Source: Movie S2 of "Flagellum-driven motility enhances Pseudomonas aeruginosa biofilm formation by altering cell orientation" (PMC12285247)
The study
The authors push suspensions of P. aeruginosa PA14 through straight microfluidic channels (400 µm wide, 60 µm deep, PDMS sidewalls on a glass base) at controlled flow rates. They compare wild-type cells with mutants lacking flagella, flagellar rotation or type IV pili, tracking single cells and measuring biofilm on the sidewalls.

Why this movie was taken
It shows the ΔfliC mutant, which lacks the flagellum and cannot swim, and is the counterpart of a wild-type movie. The text cites it for cells near the sidewall at a wall shear stress of 12 mPa, a low value in this study. Green is GFP fluorescence in the bacteria. Imaging was by epifluorescence with a 60× objective and a high-speed camera (200 frames per second at capture). There is a single panel; the printed clock runs from 0 to 0.5 s over 51 frames, about 0.01 s apart. Scale bar 10 µm. The sidewall and flow direction are not labelled in the first and last frames.

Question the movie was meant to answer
How do cells without a flagellum travel, and how are their long axes oriented, in flow near a channel sidewall?

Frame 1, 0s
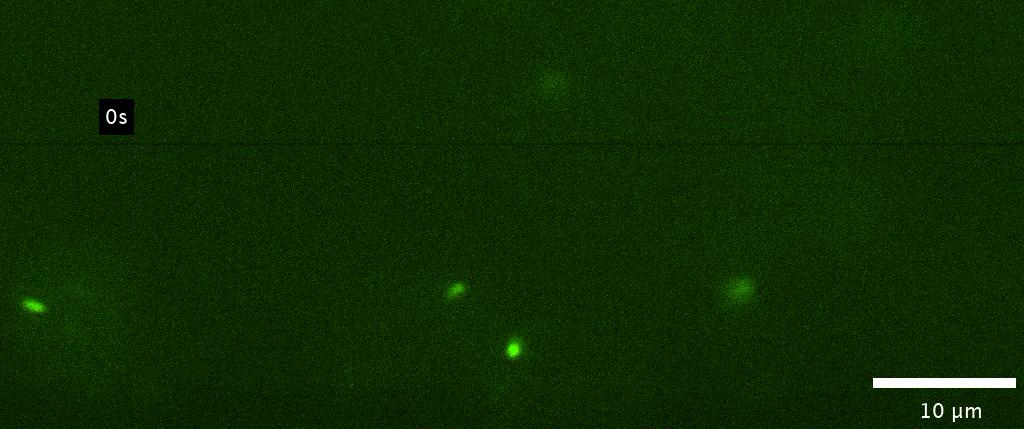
These P. aeruginosa cells are rod-shaped bodies without a motor. Wild-type cells push themselves with a single polar flagellum, whose filament is built from FliC flagellin; deleting fliC removes that thrust, leaving flow, Brownian motion and any contact with a surface to move the cell. Type IV pili should remain, but they pull only cells attached to a surface and act over seconds or longer, so they should matter little in half a second. Near a wall, fluid moves faster with distance from it, and this shear should carry each rod along while turning it in a Jeffery orbit: slow when aligned with flow, quick when crossing it. At 12 mPa in a water-like medium the shear rate is about 12 per second, so a full tumble should take one to two seconds, and the movie may catch only part of one.

At the start, the suspension is sparse and its cells share no common orientation. Two sharp GFP-filled rods, roughly 1.5 µm long, tilt in opposite senses, and a third, compact cell is probably pointing its long axis partly along the viewing direction. Blurred cells lie at other depths, where flow speed may differ. One frame cannot yet show drift, rotation or attachment.

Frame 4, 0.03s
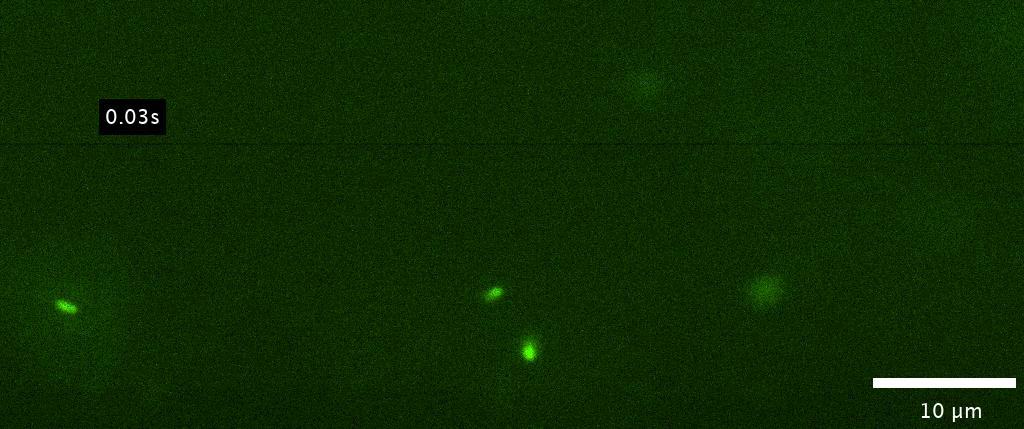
The flow carries these motorless cells downstream together, each at a speed set mainly by its position in the shear layer. All the trackable cells move steadily in one direction, with no pause or reversal, so none shows sign of attachment or self-propulsion. The compact cell travels about 1 µm (roughly 35 µm/s), the two sharp rods 2.3–2.6 µm (75–85 µm/s), and the faint cell farthest from the compact one over 6 µm (about 210 µm/s).

This gradient puts the sidewall probably just beyond the compact cell. Between that cell and the faster sharp rod, speed rises by about 50 µm/s over 4 µm, close to the 12 per second expected from 12 mPa. One blurred cell moves at only about 60 µm/s despite lying level with that rod, perhaps because its depth places it in slower fluid.

The sharp rods keep their opposite tilts. Any turning is still too small to establish, as expected over 0.03 s of a tumble lasting one to two seconds.

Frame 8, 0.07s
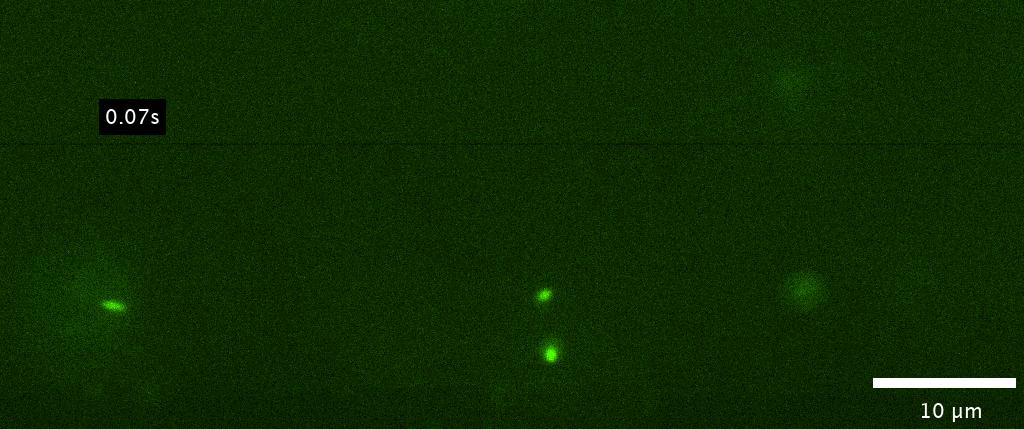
Shear keeps separating the cells while each rod also turns, and the turning now shows. The rod nearest the compact cell moves at about 88 µm/s and has nearly drawn level with it, while the compact cell makes only about 39 µm/s. The faint distant cell covers about 10 µm, or 250 µm/s. Across these 19 µm the gradient stays near 12 per second, which would put the sidewall about 3 µm beyond the compact cell if the profile is linear to zero.

The trailing rod swings from roughly 25° to 10° off the flow line. Sidewall shear alone should turn an in-plane rod the other way, so rotational Brownian motion, probably enough to turn a rod this small by 10–15° in 0.04 s, is a likely cause; shear across the channel depth is another. The rod passing the compact cell appears shorter, probably because its axis is tipping out of the focal plane. Orientation here is therefore not a pure two-dimensional Jeffery orbit.

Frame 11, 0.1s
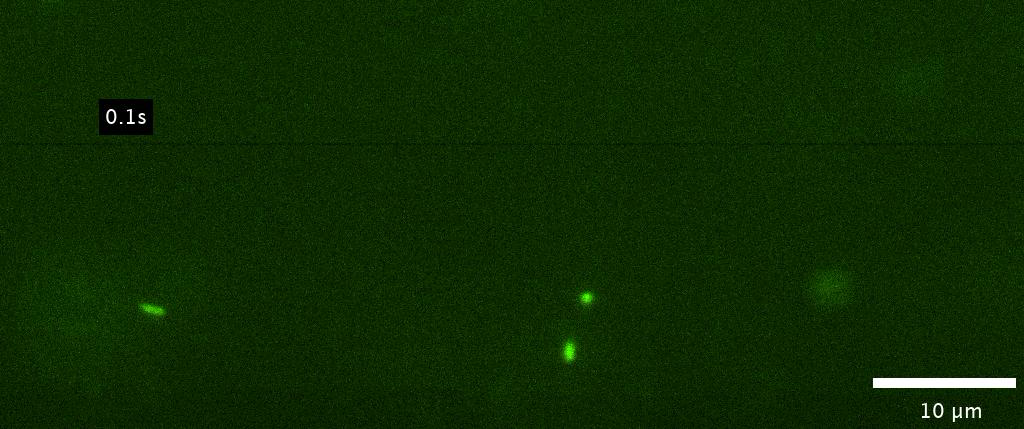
The rods keep riding the shear while turning in three dimensions. The rod farther from the inferred sidewall overtakes the compact cell, at about 95 versus 43 µm/s across a 4 µm gap. Both keep moving, with no sign of contact or attachment.

As they pass, their axes tip in opposite ways through the depth: the overtaking rod shrinks to a nearly round spot, probably seen end-on, while the compact cell lengthens by about a fifth and lies almost directly across the flow. This supports the first note's guess that the compact cell was pointing partly along the viewing direction. Shear acting on a rod perpendicular to the flow would turn it toward the flow axis rather than around it, so the compact cell's tipping into view is probably largely Brownian.

The trailing rod tilts back from about 10° to 15° off the flow line, now in the sense sidewall shear predicts, though shear alone should supply only about 3°. Without flagellar thrust, shear and thermal noise together are enough to explain this range of orientations.

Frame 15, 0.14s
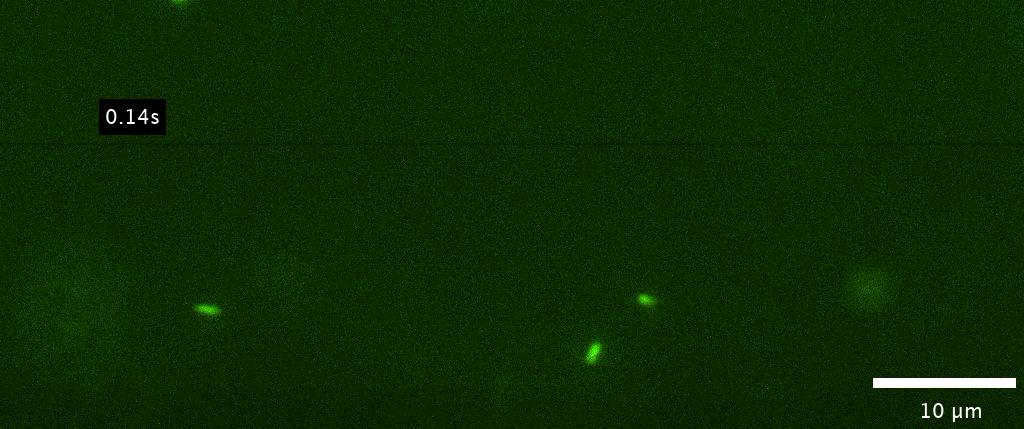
Sidewall shear now visibly tips the compact cell nearest the inferred wall. Lying across the flow, it swings steadily through about 23°, to about 64° off the flow line, its wall-distal end moving downstream as it drifts at about 43 µm/s. A 12 per second shear should turn a crosswise rod by about 24° in 0.04 s, so this looks like the fast phase of a Jeffery orbit.

Brownian motion probably dominates the others. The trailing rod, almost aligned, returns from about 15° to 8° off the flow line, against the sidewall shear. The overtaking rod, at about 104 µm/s, lengthens again as its axis tips back toward the focal plane; Brownian turning or shear across the depth could do this.

A cell only partly in view, farthest from the wall, moves at only about 200 µm/s, slower than a constant gradient predicts. The earlier linear extrapolation over 19 µm was therefore too simple: flow probably levels off away from the sidewall, and depth also affects speed.

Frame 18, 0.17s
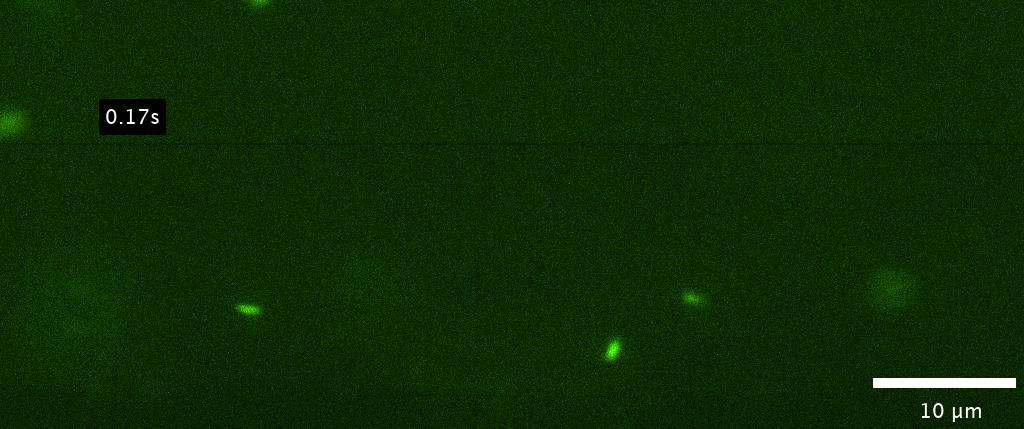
Flow keeps carrying the cells at steady speeds, but the wall-side compact cell stops turning as it travels. It stays about 60° off the flow line while moving at roughly 45 µm/s, although a 12 per second shear alone should turn it by about 13–15°. Brownian turning may have cancelled the shear, or added to it earlier, so the preceding swing is weaker evidence for a Jeffery orbit than I suggested. The trailing rod stays almost aligned, within about 10°.

Depth clearly matters for speed. Among cells at similar distances from the inferred sidewall, a faint blurred cell moves at about 200 µm/s, the trailing rod at 95, another blurred cell at 60, and the most diffuse one barely advances. That spread suggests the focal plane lies near the glass floor or ceiling, so shear through the depth probably also turns these rods. The leading rod dims and blurs as it reaches about 110 µm/s, consistent with drifting or tilting out of focus.

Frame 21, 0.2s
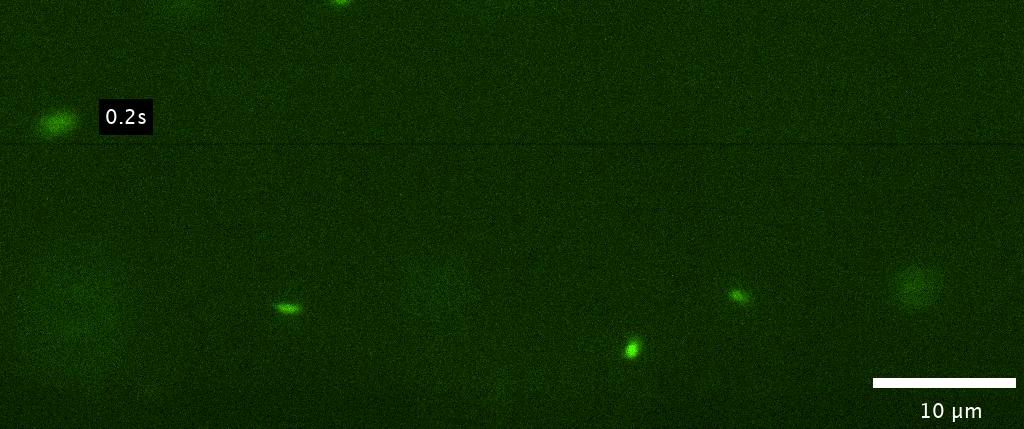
Shear and thermal noise keep turning these passive rods out of step with each other while the flow carries them at nearly unchanged speeds. The wall-side compact cell still drifts at about 45 µm/s and stays about 65° off the flow line, but its outline shortens. Its axis is probably tipping toward the viewing direction, so it is turning in three dimensions rather than pausing. The leading rod, at about 107 µm/s, wavers between about 10° and 20° off the flow line, ending near 20°. That end point is in the sense sidewall shear predicts, but the back-and-forth within hundredths of a second is what Brownian turning or its blur would give. The trailing rod stays within 10° of the flow at about 93 µm/s.

A blurred cell some 16 µm farther from the inferred wall than the compact cell moves at only about 120 µm/s, well below what a 12 per second gradient would give. It probably lies in slower fluid, closer to the floor or ceiling, further evidence that depth as well as sidewall distance sets transport speed.

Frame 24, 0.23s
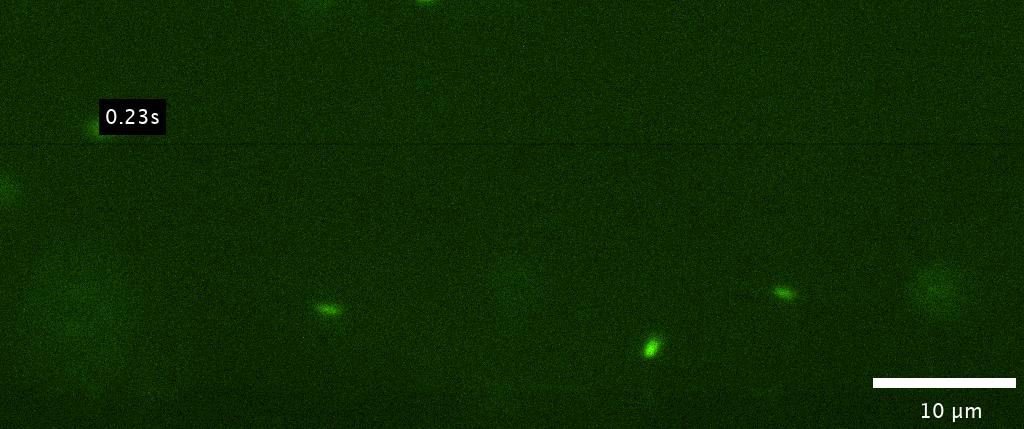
Shear may again be turning the cell nearest the inferred sidewall, while the whole suspension stays passively carried. This compact cell, still moving at about 45 µm/s, lengthens in view and leans from about 64° to 55–58° off the flow line, its wall-distal end leading. A 12 per second shear predicts about 14° here, so the turn has the right sense but falls short, and Brownian turning could do as much. Its lengthening means its axis is tipping back toward the focal plane, so the shortening noted earlier was brief.

The leading rod does the opposite: its tilt eases from about 20° to about 14°, against sidewall shear, still within the range it has been wavering over. Thermal noise or blur explains that better than shear. The trailing rod stays within about 10° of the flow.

Speeds hold at about 105 and 95 µm/s for the two rods. The most diffuse cell still barely moves; it probably lies very close to the floor or ceiling, though attachment there cannot be excluded.

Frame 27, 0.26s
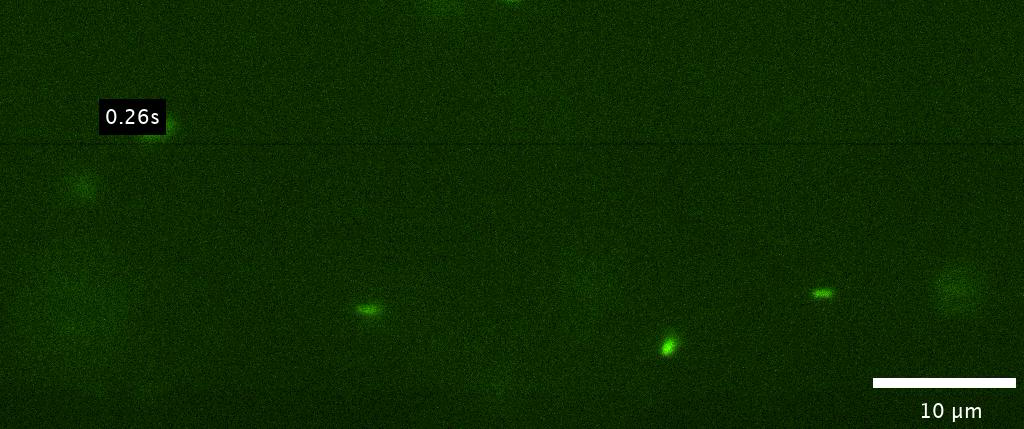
Thermal noise seems to have brought the leading rod into line with the flow. Its tilt falls steadily from about 15° to within a few degrees, continuing its earlier turn against sidewall shear. The trailing rod is also nearly parallel to the flow. Shear turns a rod slowest in this alignment, so both could linger here, although Brownian kicks can still knock them out.

The leading rod also sharpens as its measured speed falls from about 105 to nearer 87 µm/s, while its distance from the inferred sidewall hardly changes. It may be shifting in depth into slower fluid. However, a cell this size should diffuse only about 0.2 µm in 0.03 s, so random displacement along the flow and centroid error probably contribute. The trailing rod holds about 95 µm/s.

The wall-side compact cell keeps drifting at about 41 µm/s but shows no clear net turn, wavering around 60° where shear alone predicts about 14°. Its rotation still does not follow a simple Jeffery orbit.

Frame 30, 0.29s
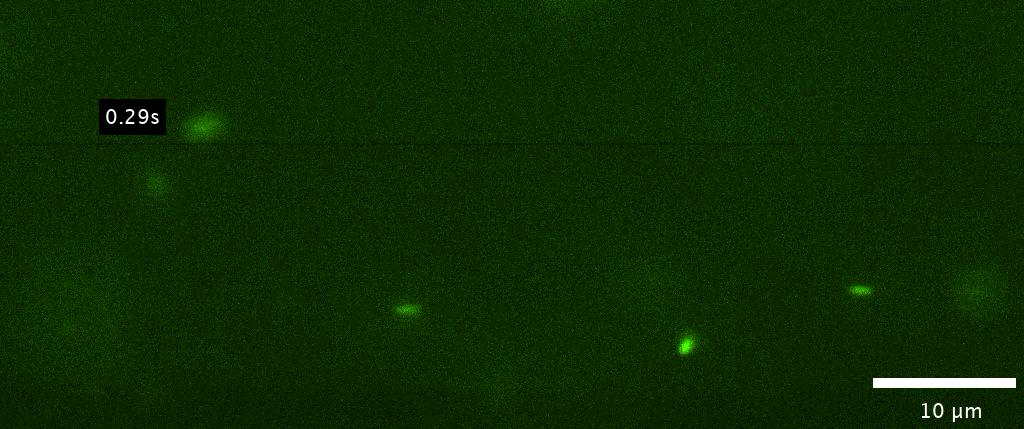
The leading rod probably has drifted in depth into slower fluid. It holds about 88 µm/s for a second interval instead of returning to 105, although it shifts slightly away from the inferred sidewall, where flow should be faster. That makes the centroid error raised earlier a less likely full explanation.

Depth shear shows in its neighbours too. At similar distances from the sidewall, one blurred cell moves at about 50 µm/s and a very diffuse one at roughly 140, bracketing the sharp rods at 88–90. These two probably lie on opposite sides of the focal plane, the faster one toward mid-channel. A cell near the far edge, about 24 µm farther from the wall than the compact cell, makes about 280 µm/s.

Orientation barely changes. Both sharp rods stay nearly aligned, the slow part of a Jeffery orbit. The compact cell drifts at 43 µm/s, still about 60° off the flow line, so Brownian turning is probably offsetting shear there.

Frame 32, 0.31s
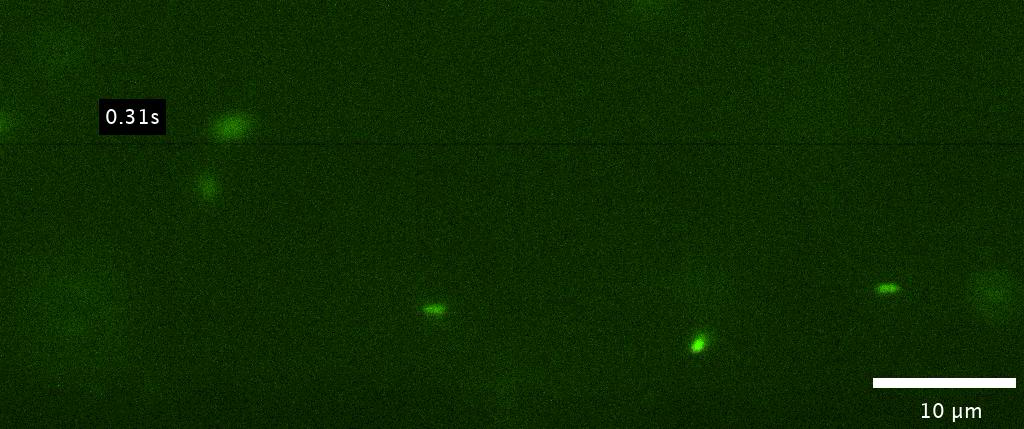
Depth, not just sidewall distance, is setting how fast flow carries these passive cells. A faint blurred cell about 11 µm farther from the inferred wall than the compact cell moves at roughly 185 µm/s, gaining on a brighter blurred cell that makes only about 100 µm/s despite lying 4 µm farther out still. Sidewall shear alone would give the opposite order, so the slower cell is probably nearer the floor or ceiling. The faint cell also changes from roughly round to elongated across the flow, probably tipping its axis toward the image plane, though a focus shift could contribute.

The leading rod speeds back up from 88 to about 97 µm/s, which weakens my inference that it had settled into slower fluid; Brownian displacement and centroid error may explain much of the dip. Both sharp rods stay nearly aligned. The compact cell continues at about 43 µm/s, leaning perhaps 5° further toward the flow, too little to separate shear from noise.

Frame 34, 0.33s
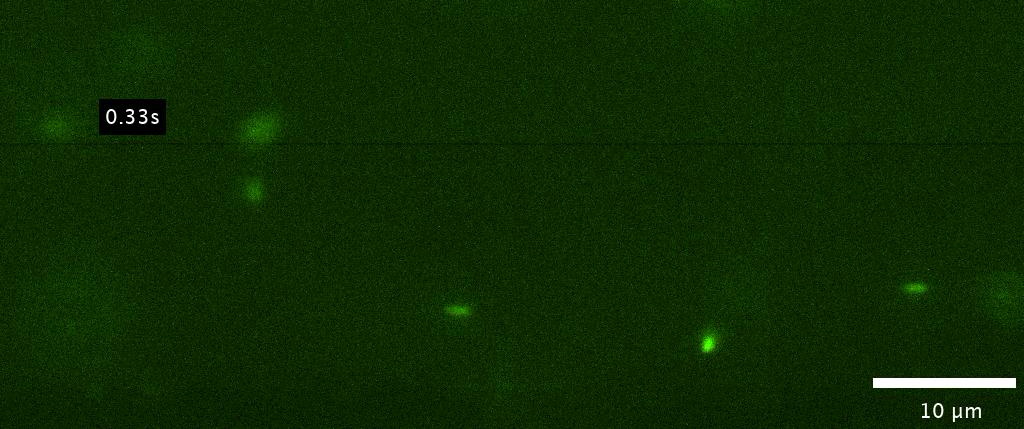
Depth sets transport speed even between cells at the same distance from the sidewall. A blurred cell that has just entered lies level with the brighter blurred one, both about 15 µm farther from the inferred wall than the compact cell, yet it moves at roughly 200–250 µm/s against 100. Sidewall shear cannot explain that twofold difference, so the slower cell is probably nearer the floor or ceiling. The faint cell moves at about 160 µm/s and almost draws level with the slow one. A very diffuse cell farther from the wall makes roughly 300 µm/s, probably nearer mid-channel.

The sharp rods stay close to the flow line at about 84 and 97 µm/s. The compact cell, at about 35 µm/s, swings nearly 20° more upright, to about 70°, opposite to sidewall shear and well beyond its small lean of the last interval. Most of the swing comes in about 0.01 s, which Brownian turning of roughly 10° in 0.02 s could only partly supply against the shear. Its axis may also slope through the depth, where a small tip changes the projected angle quickly and shear across the depth can oppose the sidewall's.

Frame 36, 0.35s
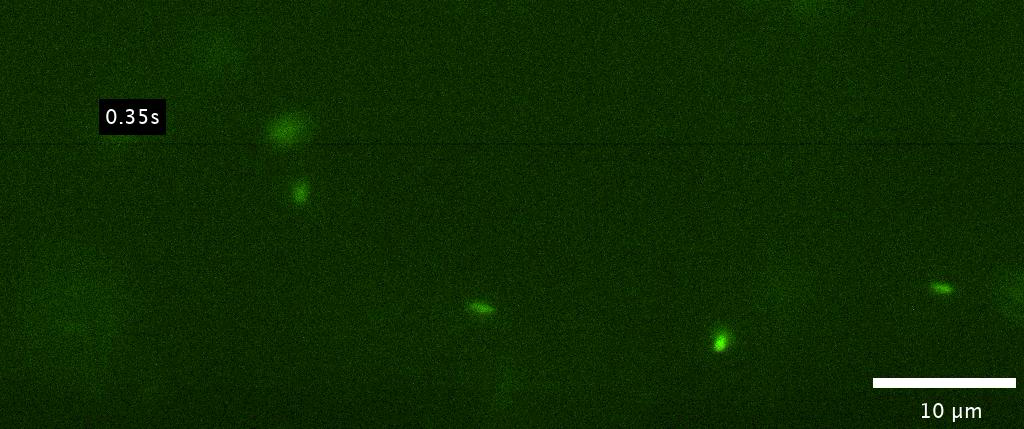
Both sharp rods begin to leave alignment with the flow, turning in the sense sidewall shear predicts. Each goes from within a few degrees of the flow line to roughly 8–12°, its downstream end dipping toward the inferred wall. Shear alone should turn a nearly aligned, short rod only about 3° in 0.02 s, so Brownian turning probably added the rest. Together they could be leaving the slow phase of a Jeffery orbit, but two small tilts could agree by chance. The compact cell keeps its steep lean at about 46 µm/s; the rods make about 82 and 93 µm/s.

The faint cell, at about 160 µm/s, now overtakes the brighter blurred one, which holds 100 µm/s despite lying farther from the wall. The faint cell also sharpens somewhat and stays elongated across the flow. With its earlier slowing from 185 µm/s, this suggests it is nearing the focal plane, where slower fluid probably lies, although tilting may also sharpen it.

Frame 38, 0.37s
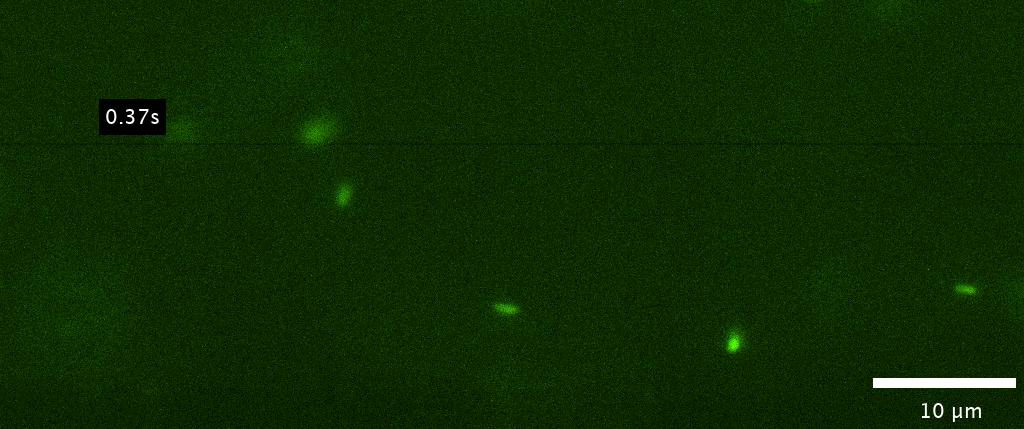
Flow keeps carrying the motorless cells at nearly unchanged speeds, and the cells nearest focus now tie sidewall distance to speed fairly well. The compact cell makes about 46 µm/s, the two rods 2–4 µm farther from the inferred wall 82–87, and the sharpening faint cell about 10 µm farther roughly 154. That is a gradient of about 11 per second, close to the 12 expected, so much of the earlier scatter probably came from cells at other depths. The brighter blurred cell still makes only about 105 µm/s, and the faint one moves clear of it.

Neither rod continues the turn I read as possibly leaving alignment: the leading rod steepens briefly, then returns to about 8°, and the trailing rod stays within about 10°. Brownian wobble or measurement error explains that better. The faint cell stays largely crosswise and looks narrower, probably from better focus, with no clear net turn.

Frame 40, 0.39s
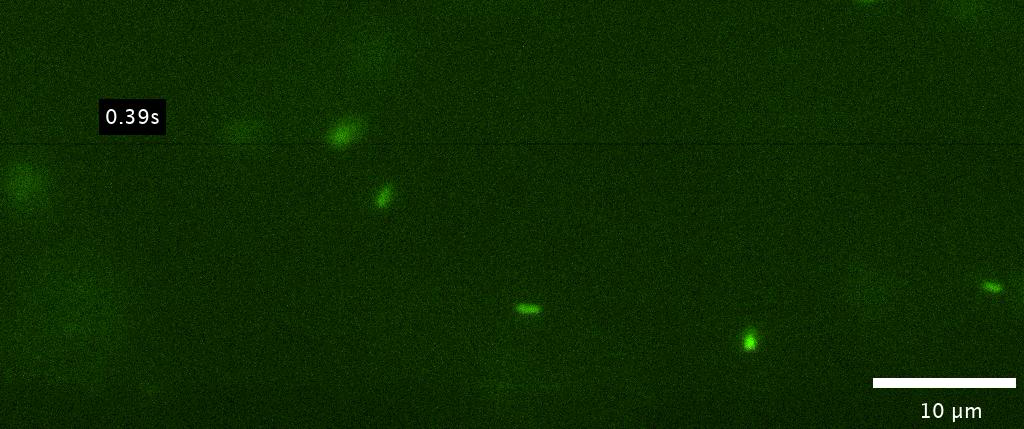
Sidewall shear is probably tipping the faint crosswise cell toward the flow. It leans steadily from about 78° to 63° off the flow line, its wall-distal end leading. A 12 per second shear should turn such a rod about 13° in 0.02 s, so size and direction fit the fast part of a Jeffery orbit, though Brownian turning of around 10° could do much of it.

The wall-side compact cell turns the other way, standing almost crosswise, and the trailing rod swings back to within 5° of the flow. The leading rod tips to roughly 15°, in the shear sense but too far for shear alone. This disagreement again points to strong thermal noise.

The compact cell makes about 55 µm/s, the trailing and leading rods 78 and 93, and the faint cell 140. The gradient from compact to faint cell is now nearer 8 per second, so the close match to 12 in the last note was partly fortuitous: Brownian steps and centroid error easily shift speeds over 0.02 s.

